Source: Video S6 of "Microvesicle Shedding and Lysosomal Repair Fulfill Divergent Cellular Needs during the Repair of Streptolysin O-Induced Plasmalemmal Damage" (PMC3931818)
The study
The authors expose cultured human cells to streptolysin O (SLO), a bacterial toxin that forms pores in the plasma membrane, and ask how cells deal with the damage, comparing microvesicle shedding with lysosome-dependent repair in different cell types and cell regions.

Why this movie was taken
It looks at blebs, spherical cytoplasmic protrusions joined to the cell body by a thin neck and described as free of organelles, including lysosomes. HEK 293 cells transiently express annexin A1-YFP (yellow), a protein that binds membrane phospholipids when intracellular calcium is high and is otherwise cytoplasmic, so its location is an indirect readout of calcium; the yellow signal is not a direct calcium dye. Cells on glass in calcium-containing buffer at 25°C were challenged with SLO. Single-panel laser scanning confocal time-lapse, 63x oil lens, spanning 201 s; about 32 distinct frames, so roughly 6 s apart. Time is counted from the first frame, as the delay after toxin addition is not stated. No clock or scale bar is visible in the frames supplied.

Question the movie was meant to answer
Where is annexin A1 in the blebs and in the cell body during exposure to the toxin, and does its distribution change over time?

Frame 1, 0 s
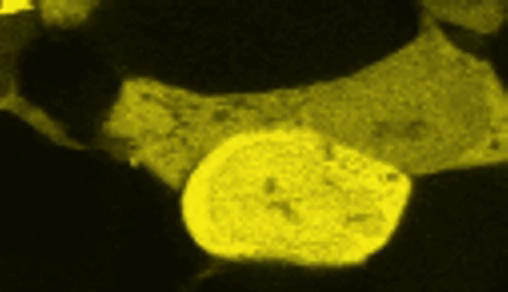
These HEK 293 cells rely on an intact plasma membrane to hold cytosolic calcium around 100 nM against millimolar calcium outside. SLO binds membrane cholesterol and assembles into large pores that let calcium in. From other work, calcium at high enough levels drives annexin A1 onto acidic phospholipids of the plasma membrane and some internal membranes, where it is thought to help seal or isolate damage; when calcium falls, it returns to the cytosol. Annexin A1-YFP therefore reports whether each compartment has crossed that calcium threshold, and the test is whether a bleb can cross it separately from its cell body.

For now the cells look unbreached at this level. Annexin A1 is spread through the cytoplasm of both the compact, strongly expressing cell and its elongated, weaker neighbour, with no thin line of it at their edges. The broad bright margin of the compact cell is probably cytoplasm around a slightly dimmer nucleus, whose dark patches may be nucleoli. Small dark spots in the neighbour are probably organelles that exclude the protein. The difference in brightness between the cells most likely reflects transient expression, not calcium. No clear spherical bleb is present; a tiny bright spot on the neighbour's edge is unexplained. Toxin may already be bound, since the delay is unknown.

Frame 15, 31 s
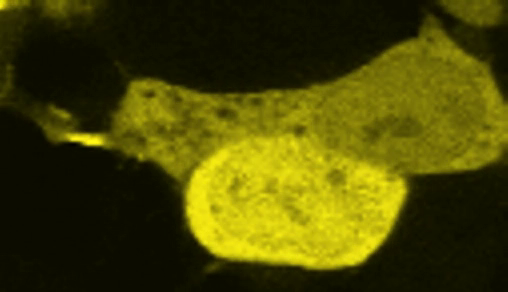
The first local calcium response has probably begun, in a thin process rather than a bleb. The strand between the elongated cell and its neighbour across the gap stayed dim through 26 s, then by 31 s held annexin A1 in a short streak far brighter than the elongated cell's own cytoplasm. Cytosol filling so thin a strand should look dimmer than a cell body, so the protein has probably concentrated on its membrane. A pore in or near the strand would raise calcium quickly there, because the volume is small and the membrane area relatively large. Which cell owns the strand is unclear, and a brighter neighbour's process moving into focus could contribute, since other details also shift at 31 s.

Both main cell bodies still keep annexin A1 cytoplasmic, with no membrane line, so any calcium rise there remains below the binding threshold. Neither has a clear spherical bleb.

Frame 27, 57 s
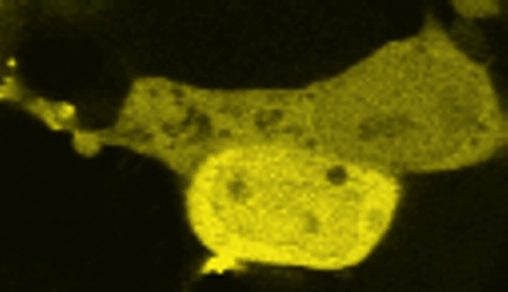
The process joining the elongated cell to its neighbour has ballooned into the first clear bleb. Its annexin A1 streak persisted through 48 s, thickened into a bulge by 52 s, and by 57 s was replaced by a small sphere filled evenly with protein, matching the elongated cell's cytoplasm in brightness and with no bright rim. Membrane has probably detached from its actin cortex, letting pressure push cytosol in. The even filling suggests calcium in the bleb is now below annexin's binding threshold, through sealing or dilution by inflowing cytosol, although bound protein leaving the focal plane could look similar.

Responses elsewhere remain local. Annexin A1 marks a ring and spots in the neighbouring process, perhaps another bleb. At the compact cell's base, a thin process that was faint from the start gains annexin A1 by about 37 s and is an intense deposit by 50 s, likely a new calcium-rich site. Both cell bodies still hold the protein in the cytoplasm, so these small compartments are behaving separately from them. The darker areas in both cells could be swelling compartments or a focus shift.

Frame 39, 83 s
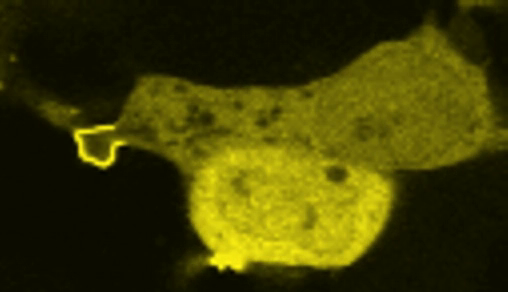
The bleb has crossed annexin A1's calcium threshold while the body of its cell has not. It was still filled, without a bright rim, at 79 s, but by 83 s annexin A1 traces its membrane in a sharp line and its interior is darker than the cell body, so protein moved onto the membrane within about one frame. The bleb's signal in this plane rises nearly twofold as the body's near end dims by about a tenth, so the membrane is probably already drawing annexin A1 through the neck as well as from the bleb's own cytosol. The line runs a short way along both sides of the neck and stops, showing that the bleb belongs to the elongated cell. Calcium is probably entering through a pore in the bleb; in HeLa cells, SLO pores were found mostly on blebs (PMC8926344). Host channels could contribute, since expanding blebs raise calcium even without toxin (PMC7817837). The narrow neck would slow its spread into the body.

Before this, the bleb swelled by 66 s into a sphere about 1.5 times as bright as the body, probably carrying annexin A1 released from the earlier streak. From 70 s it turned angular and by 79 s had dimmed to about three quarters of the body's brightness, as that pool drained or the bleb thinned, perhaps with an actin cortex reassembling beneath it. The neighbouring process lost most of its bright annexin A1 by 66 s, through calcium recovery or a focus change. The compact cell still concentrates it in its basal protrusion.

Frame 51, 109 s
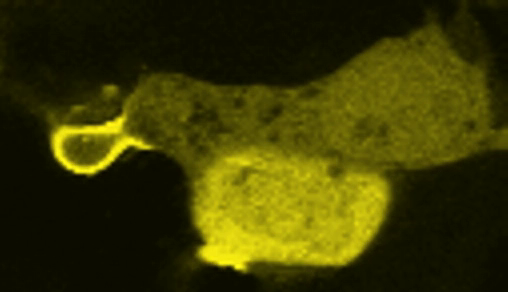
The bleb stays above annexin A1's calcium threshold and has become a trap for the protein. Its rim changes little until 87 s, then thickens, most clearly by 96 s, while the elongated cell's cytoplasm dims, first beside the bleb and then progressively along the cell, losing about a third by 109 s. Its large oval nucleus at the far end loses only about a tenth. Annexin A1 is probably diffusing through the neck from the cytoplasm and binding the bleb membrane, while the nuclear envelope holds back the nuclear pool. Bleaching alone should not spread outward from the bleb or spare the nucleus.

Calcium also seems to be leaking past the neck. By 96 s annexin A1 lines the adjoining shoulders of the cell body, but the thin line on the upper shoulder has faded again by 109 s and the rest of the body has no rim, so buffering and pumping probably still confine the rise.

The angular bleb pushes out a corner at 92 s, then rounds into a smooth teardrop by 103 to 109 s and enlarges, as if pressure, perhaps from water entering with ions through pores, outweighs any cortex. In the compact cell, annexin A1 accumulation broadens from the protrusion along the base, while most of its cytoplasm stays filled.

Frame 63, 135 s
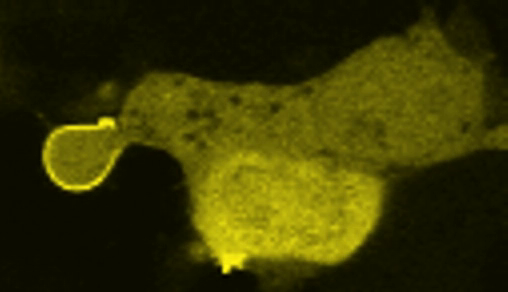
The bleb's calcium has probably dropped below annexin A1's threshold and then risen again, so the trap noted earlier is reversible. Its thick rim lasts to 118 s. By 122 to 127 s the bleb is larger and its interior has filled with annexin A1, and by 131 s the rim is gone, leaving a bulb more than twice as bright as the cell body. The membrane has released its accumulated protein faster than the neck can drain it, probably because calcium cleared once pores sealed or closed. A focal plane grazing the bleb's coated cap seems less likely, since its outline does not shrink.

The body gets protein back from the neck outward: its near end is brighter by 122 s and the cytoplasm further along by 131 to 135 s, the reverse of the depletion, while the nucleus hardly changes. By 135 s a thinner rim has returned around a body-like interior, suggesting renewed calcium entry acting on a depleted pool. A patch at the upper neck stays bright throughout, perhaps a lasting repair site or annexin-bound membrane.

In the compact cell, basal accumulation shrinks to one spiky spot. That could be partial recovery, although the cell's edges are also blurring, so the plane may be moving through it. Neither cell body gains a rim.

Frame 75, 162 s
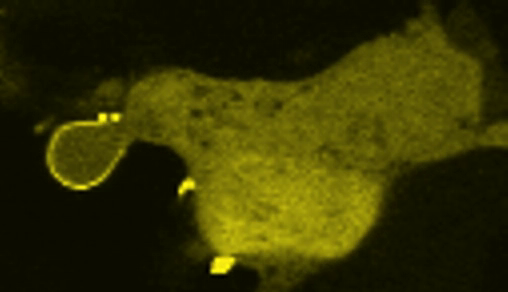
The bleb has gone through another calcium cycle, as expected if its membrane is repeatedly breached and resealed, though calcium fluctuating through lasting pores or host channels could look the same. Annexin A1 holds its rim through 140 s, then by 144 s leaves it and fills the bleb to about 1.6 times the cell body's brightness. This pool fades to about 1.3 times by 157 s, probably draining through the open neck. By 162 s annexin A1 is back on the membrane as a thinner rim around an interior darker than the body, consistent with calcium re-entry acting on a smaller pool. Recurrence without much size change makes a focus shift less likely.

The upper-neck patch splits into two compact spots that stay bright while the bleb membrane releases its annexin, and a smaller spot sits on the bleb's underside at 149 to 157 s. The neck spots may be shed or pinched-off vesicles, cut off from the cell's calcium pumps; their detachment is not resolved. The compact cell's basal spot condenses similarly. A new deposit appears by 157 s where the two cells' margins meet, so either cell could own it, and it brightens by 162 s. Neither body gains a rim.

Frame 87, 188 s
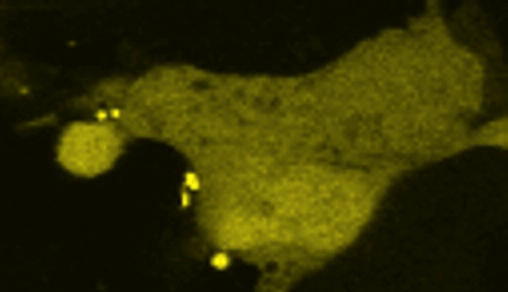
The bleb completes a third calcium cycle, and this time annexin A1 leaves its membrane in stages. Calcium first appears to rise further: by 170 s the rim has thickened, the interior is only about half as bright as the cell body, and a thin annexin line runs past the neck onto the body's lower shoulder, suggesting brief leakage. The body's near end dims again by roughly a seventh, so the bleb is probably trapping its protein once more. By 175 s that line is gone, the neck side has lost its rim and the interior has refilled to above the body's level, while the far side stays coated until 184 s. Calcium is probably clearing first where the neck opens to the body's buffers and pumps. By 188 s the whole rim is gone, the bleb is evenly filled, brighter than the body, and the near end has regained brightness.

The bleb also shrinks and rounds from 184 s, losing about a quarter of its area in this plane by 188 s. In toxin-free cells, retracting blebs have lower calcium and a reassembled actin cortex (PMC7817837), which fits the release here, though a focal plane nearer its cap could contribute.

The neck spots stay bright through this release, consistent with isolated vesicles. The deposit at the junction of the two cells elongates into two lobes joined by a faint bridge, while the compact cell's basal spot rounds up and sits apart from the cell's edge in this plane. Both bodies remain cytoplasmic.

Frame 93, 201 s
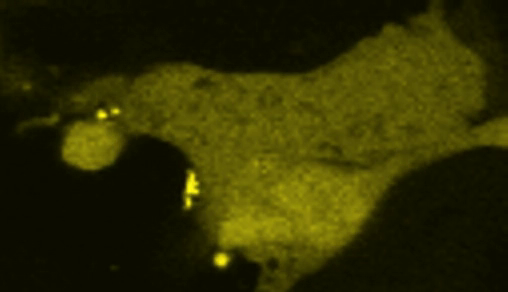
The bleb ends the movie without a rim, so its calcium is probably still below annexin A1's threshold. The bright pool released at 188 s falls to about 1.2 times the elongated cell body's level by 194 s, probably by draining through the neck, but at 201 s the bleb is again about 1.5 times as bright as the adjoining body. Its released protein has therefore not fully re-equilibrated. The neck has dimmed meanwhile; it may have narrowed enough to slow exchange, or left the focal plane. The bleb keeps shrinking modestly toward the neck, which would fit cortical contraction, although focal drift is a real alternative because the compact cell's edges are now strongly blurred. Whether this recovery would last longer than earlier ones cannot be known here.

The neck spots, the compact cell's basal spot and the deposit where the two cells meet stay intensely bright, so they have not recovered with the bleb, as expected of shed or isolated membrane. The junction deposit's two lobes now lie together in a ragged mass.

Neither cell body ever gained a complete rim. Across the movie, annexin A1 cycled reversibly between bleb membrane and cytosol while the bodies largely stayed below threshold, supporting the bleb as a semi-independent calcium compartment whose neck still lets protein pass.

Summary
SLO pores let calcium into a cell. Annexin A1 binds membrane when calcium is high and returns to the cytosol when it falls, so its position reports each compartment's state indirectly.

At 0 s both main HEK 293 cells held annexin A1 in the cytoplasm. A thin process on the elongated cell concentrated it by 31 s, became an evenly filled bleb by 57 s, and was briefly brighter than the body by 66 s. By 83 s annexin A1 coated the bleb's membrane. By 109 s the rim was thick and the cell's cytoplasm had lost about a third of its signal, starting beside the bleb, while the nucleus lost about a tenth, probably because cytosolic protein diffused through the neck and was trapped. The rim was gone at 131 s and the cytoplasm refilled from the neck outward. The rim returned at 135 s, was released at 144 s, had returned by 162 s, and was lost in stages from 175 to 188 s. At 201 s the bleb was evenly filled, smaller, and still brighter than the body. Repeated breach and resealing, with calcium clearance, is a likely cause but is not shown. The compact cell instead formed a basal deposit that stayed bright; another lasting deposit formed where the two cells meet.

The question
Annexin A1 alternates between the bleb's membrane and its cytosol, while in the cell bodies it stays mainly cytoplasmic. The bleb is filled at 57 s, rimmed at 83 and 109 s, filled at 131 and 144 s, rimmed at 162 s, and filled at 188 and 201 s. The bodies never gain a complete rim, although annexin A1 briefly lines membrane beside the neck at 96 to 109 s and 170 s. In the companion Video S5 a neurite cycles similarly and a whole neuroblastoma cell body gains a rim, so a body rim is visible when it occurs. The movie answers the distribution question clearly for this one bleb. It only partly supports the mechanism: calcium, pores and sealing were not measured, no untreated cell is shown in this movie, and a single plane that probably drifts late in the series could miss binding elsewhere.

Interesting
1. The bleb's rim forms and releases three times, with bound periods of unequal length. This could reflect successive pore insertion and repair, calcium fluctuating through lasting pores, or host channels, since expanding blebs raise calcium without toxin through Orai1 (PMC7817837). I am confident of the cycling, unsure of its cause. Imaging a calcium dye and an impermeant dye together, with toxin washout and Orai1 inhibition, would separate these.

2. The neck passes protein while the rim stays largely confined to the bleb. Cytoplasm empties and refills from the neck outward, and during the third release annexin A1 leaves the neck side by 175 s but the far side only by 188 s, as if the body clears the bleb's calcium through the neck. I am fairly sure of the protein exchange, less of the calcium route, seen in one event. Fast volumetric calcium imaging, photobleaching across the neck and pump inhibition would test it.

3. Two spots at the neck, the compact cell's basal deposit and the deposit between the cells stay bright while the bleb releases its annexin A1. They could be shed vesicles or still-attached, calcium-rich membrane. Their persistence is clear; detachment is not. A membrane dye, photobleaching and calcium chelation or correlative electron microscopy would distinguish these.

